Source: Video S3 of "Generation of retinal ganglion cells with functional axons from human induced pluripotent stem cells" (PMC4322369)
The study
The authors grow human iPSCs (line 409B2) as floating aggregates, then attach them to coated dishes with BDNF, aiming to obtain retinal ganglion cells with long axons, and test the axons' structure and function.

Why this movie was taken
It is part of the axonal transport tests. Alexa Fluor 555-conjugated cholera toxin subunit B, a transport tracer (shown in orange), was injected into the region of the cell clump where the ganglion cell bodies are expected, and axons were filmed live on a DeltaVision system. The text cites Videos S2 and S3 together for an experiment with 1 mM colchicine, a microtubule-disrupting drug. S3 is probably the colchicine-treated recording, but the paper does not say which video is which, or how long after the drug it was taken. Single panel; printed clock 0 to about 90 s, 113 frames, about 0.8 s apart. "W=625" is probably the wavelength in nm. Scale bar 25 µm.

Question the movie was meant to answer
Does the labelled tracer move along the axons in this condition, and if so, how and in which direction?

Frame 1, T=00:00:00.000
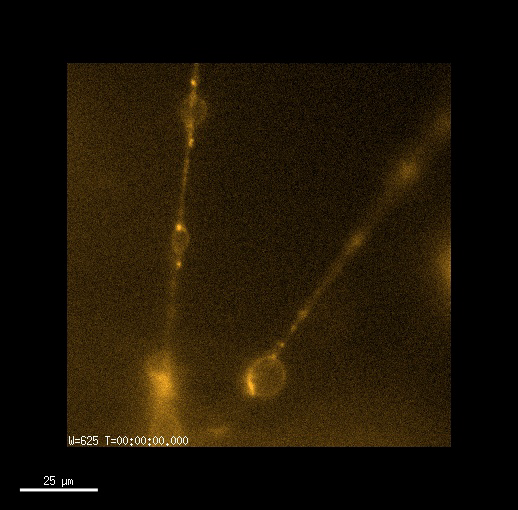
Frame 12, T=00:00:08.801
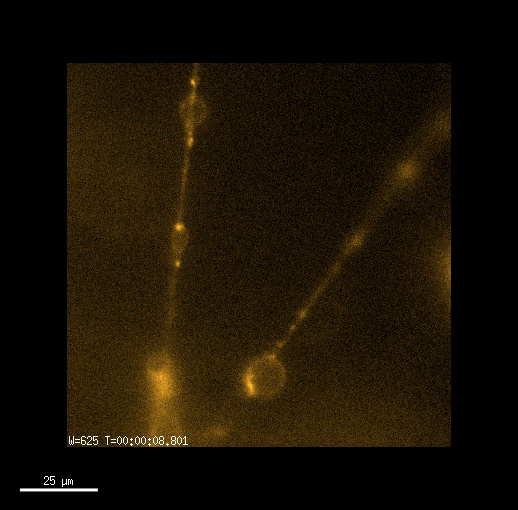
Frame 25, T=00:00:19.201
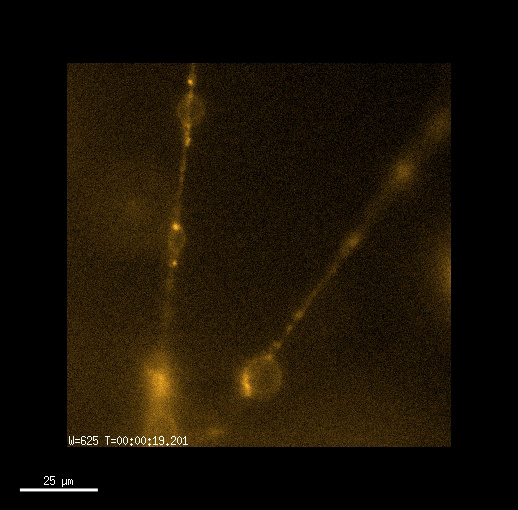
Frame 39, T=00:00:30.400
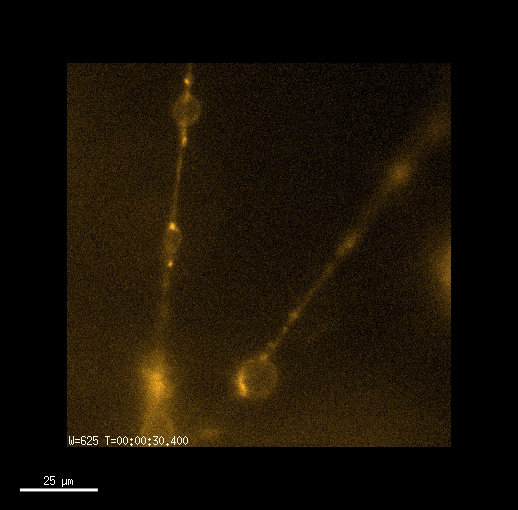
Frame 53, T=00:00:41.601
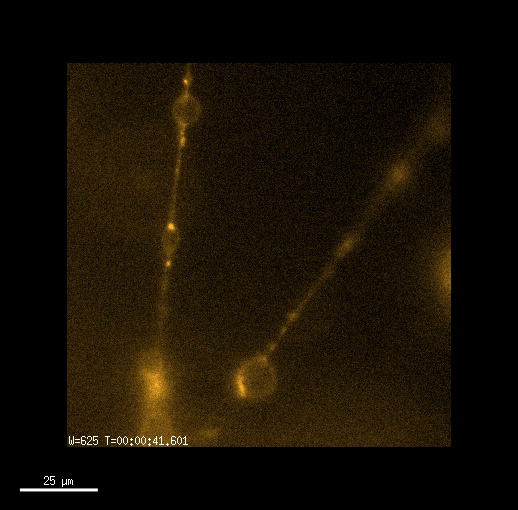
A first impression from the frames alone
The left axon's bow seems to reverse side: curved one way at the start, straight midway, curved the other way at the end. Seen: I compared the lower swelling's flanking puncta with a straight line from the topmost deposit to the blurred body. The lower punctum lies roughly 1.5 µm to one side at 0 s, close to the line near 53 s, and roughly 1.5 µm to the other side at 90 s. The lower swelling crosses the shaft in the same direction, so it seems to stay on the outside of the curve. The notes describe bending but not this reversal. Inference: a slack, suspended stretch may swing around its chord like a jump rope, so one motion would explain both the sideways shift and the rolling of the swellings. Loss of microtubule stiffness could leave such a slack shaft, but fluid motion or degeneration could too. The numbers are rough readings from the sheets, and the lower reference is out of focus.

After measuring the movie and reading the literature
Axon swellings shift across a nearly straight shaft
In one nerve fibre that was probably treated with a microtubule-disrupting drug, four of the five swellings and bright spots measured shift sideways relative to the shaft, by 0.5 to 2 µm in 90 seconds, perhaps by rolling around it, while the sharp part of the shaft bends only about 0.2 µm, so the apparent reversal of its curve comes mostly from the points used to draw it.

What cannot be tested comes first: the depth of the motion, its handedness, its driving force and the part played by the drug. The paper does not say which movie is treated, and there is no z-stack. Everything below is one fibre in one movie.

The first reader judged the left axon's shape from the deposits on it. The lower bright punctum does pass from one side of the chosen line to the other, about +1.1 to -1.5 µm over 90 s, whichever of eight reference pairs is used. So the thing seen is real.

The shaft does something smaller. Traced where it carries no deposits, with shaft as reference at both ends, it starts straight and gains a leftward bow of about 0.2 µm, without changing side. With other reference points it always moves left, but its starting side depends on the choice; half of the pairs do give a sign change. An artificial reversal was recovered almost in full. The reversal of the shaft is therefore not established.

What moves more is the attached material. Four of five features change their offset from the adjacent shaft: the lower punctum and lower swelling cross from right to left by 1.8 and 2 µm, the punctum below the sphere moves left by 0.5 µm, and the sphere moves right by 1.2 µm; the punctum on top of the swelling stays on axis. Widths stay nearly constant. The sphere's rim sharpens while the shaft's width barely changes, which suggests a move in depth.

Rolling about the axis fits this, but is inferred. Against it, the crossing punctum never blurs, the sphere is still in the first third while the punctum already moves, and the near-perfect correlation of the features drops to 0.28-0.77 on step differences. A one-angle model was degenerate. Two strands sliding over each other is a serious rival: S2 shows two lines at the top of the same fibre, and a crossing strand appears late in S3.

Drift of 12 px tracks the offsets in trend but not in steps, and cannot move features in opposite directions. The second fibre in S3 keeps its path within 0.23 µm, and in S2 the left fibre's puncta and sphere keep their sides.

The paper's passages report only blocked transport; Fig. S9 could not be seen. The nearest published motion found is rotation of growth-cone filopodia. Colchicine studies opened report diameter, not rolling. This is a modest mechanical curiosity.

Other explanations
Two or more strands sliding or twisting over each other, about 23%. For: two parallel lines at the top of the same fibre in S2 and a crossing or Y-shaped strand below the swelling late in S3; EM shows several axons side by side; the unequal timing of sphere and P3. Against: the shaft between swellings looks single in S3.
In-plane local shift or remodelling without rotation, about 10%. For: P3 stays sharp while crossing; one plane only. Against: constant widths, the sphere's focus change.
Jump-rope swing of a slack shaft (first reader), about 8%. For: bow and P3 correlate (r=0.94; a trend-inflated figure), and bow moves left in all 8 reference pairs. Against: in-focus bow changes only 0.2 µm and one-sidedly; the swelling moves 2 µm relative to the local shaft; the sphere goes right while the shaft bows left, ending inside the curve.
Drift, tilt or focus artefact, about 4%. For: 12 px drift, offsets track it even after detrending (0.67-0.76), blurred lower body. Against: opposite directions on one fibre, no step correlation, fastest drift not matched by fastest rolling, right fibre unchanged. The force behind any motion, including fluid flow, is untested.

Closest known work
Nearest opened: PMC5736583 (keyword passages): growth-cone filopodia rotate about their axis, right-screw. Same: axial rotation of part of a neuron. Differs: filopodia of growth cones, not swellings on an axon shaft. Left as new: lateral shift, possibly rolling, of swellings on one shaft.
PMC5478281 (keyword passages): axon shafts zipper, some vertices entangled or crossing. Same: relevant to the two-strand rival. Differs: no swellings rolling in the passages.
PMC7508847 (keyword passages): spheroids on degenerating axons filmed live. Same: spherical swellings. Differs: size, number and calcium measured; no rotation in the passages.
PMC5660205 (keyword passages, a check, and abstract opening): colchicine or nocodazole on Drosophila axons, diameter followed for 60 min. Same: microtubule disruption in live axons. Differs: diameter decrease, no rotation in the passages.
PMC9406316 (opened): varicosities from mechanical interaction; no match for rotation, twist, eccentric, colchicine or beading.

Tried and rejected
Puncta as markers of shaft position: rejected, most sit off axis. Chord to the blurred body: sign depends on the window. Ellipse fits: the lower-swelling fit collapsed onto the bright punctum after about 55 s, and the sphere fit gave smaller offsets and a narrower, changing size, so shaft-aligned edge positions were used. Single-angle rotation model: degenerate. Very high correlations as evidence of one shared motion: weakened by detrending and differencing. Focus change of P3 as proof of depth: not found. P1 broadens (2.12 to 2.43 px) and P2 narrows (2.52 to 2.10 px), without a clear reading. The right-bead track settled on a nearby bead and is used only as a drift and distance check. Ten searches gave no report of swellings rolling on axons, within openly licensed papers and keyword matches.

